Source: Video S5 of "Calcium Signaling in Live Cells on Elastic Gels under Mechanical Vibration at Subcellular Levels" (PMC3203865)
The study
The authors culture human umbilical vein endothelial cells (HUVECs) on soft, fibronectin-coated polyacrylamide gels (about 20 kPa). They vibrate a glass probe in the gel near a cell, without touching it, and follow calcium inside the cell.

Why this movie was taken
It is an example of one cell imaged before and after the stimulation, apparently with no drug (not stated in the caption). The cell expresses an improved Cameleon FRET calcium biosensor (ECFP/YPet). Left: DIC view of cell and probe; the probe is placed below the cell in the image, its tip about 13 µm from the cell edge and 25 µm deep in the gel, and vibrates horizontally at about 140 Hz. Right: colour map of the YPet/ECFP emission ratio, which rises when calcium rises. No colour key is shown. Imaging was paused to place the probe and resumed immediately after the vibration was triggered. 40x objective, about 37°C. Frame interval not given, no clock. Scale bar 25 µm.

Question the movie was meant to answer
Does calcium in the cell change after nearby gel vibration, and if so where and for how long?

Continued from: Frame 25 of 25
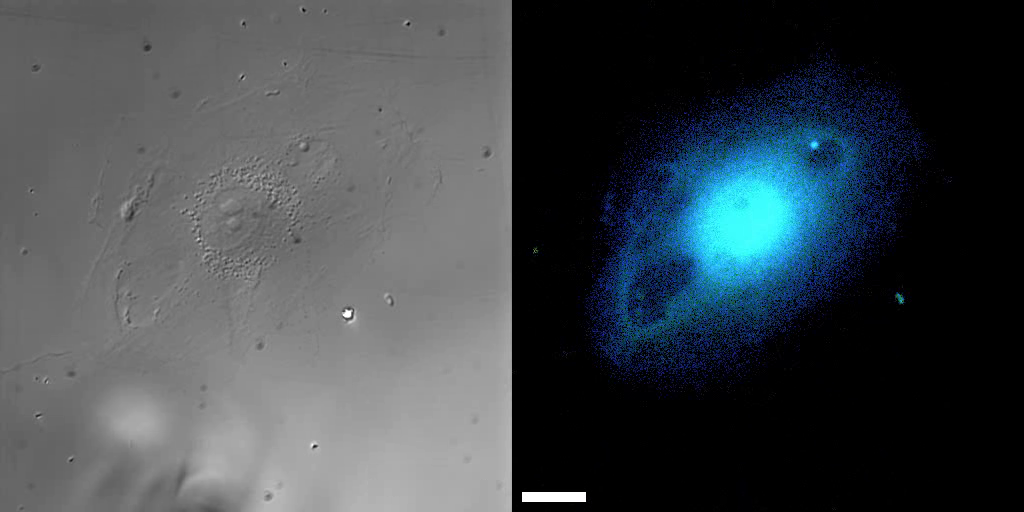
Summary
A spread endothelial cell keeps cytosolic calcium low by pumping it out and into the ER, and can turn force on its fibronectin adhesions into a calcium rise. From frames 1 to 10 this cell rested, apart from one local, probably spontaneous rise around the larger sensor-poor oval (frames 4 to 6, strongest at 5) and ordinary ruffling. At frame 11, the first labelled "Vibration", the Cameleon's ratio was raised across the cell, most over the nuclear region and least at the tip farthest from the probe. Stretch-activated entry, perhaps amplified by ER release, probably caused this, but this movie cannot separate them. By frame 12 the centre was falling while the far end was still rising. The nuclear region was near baseline by frame 14 and the far lamellae by frame 15. The probe-facing side fell slowly and was still slightly raised at frame 25. Probe release at frame 20 brought a brief local rise on that side but no second whole-cell transient, and the cell stayed spread. The shaking itself is brief, so most of this recovery probably followed it. In a companion HUVEC study, no vibration was left by imaging a few seconds later (PMC4422584). No clock is shown, so durations can be given only in frames.

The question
Yes: calcium apparently rose across the whole cell after vibration, strongest over the nucleus and perinuclear region (frame 11 against frames 1 to 10). Away from the probe it cleared within about four frames (by frame 15). Facing the probe, about a third to a half of the displayed rise remained at frame 18 and a small part at frame 25. The movie answers partly. It shows clearly that the ratio changed and that most of the cell recovered, and debris that kept its hue argues against a shift of the whole image. It does not show where the rise began, because imaging was paused, or how long it lasted in seconds. The direction assumes the usual map order, and displayed hue also follows sensor brightness, so gradients are less certain than changes over time. One cell without an unvibrated control cannot exclude spontaneous activity or an effect of probe placement.

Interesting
First, the probe-facing cytoplasm recovered last and incompletely, while the far end rose last and cleared early. This could mean lingering entry where the probe held the gel strained, or slower clearance in thin cytoplasm. I am fairly sure of the pattern but not the cause. Moving the probe to the opposite side would show whether the slow region follows it; removing external calcium would test entry.

Second, the larger oval's rim rose before vibration was labelled (frame 5). Another cell in this study (Video S6) also made local edge transients before vibration, so this is probably spontaneous local signalling rather than noise, though the sensor is sparse there. Simultaneous two-channel imaging, with a calcium-insensitive sensor as control, would test it.

Third, release gave only a brief local rise in that same region, whereas vibration gave a whole-cell one. Unloading may strain the cell too little or too slowly, channels or stores may not have recovered, or the local rise may be coincidence or refocusing. My confidence in the cause is low. Releasing the probe at different speeds, without prior vibration, with an ER calcium sensor, would distinguish these.

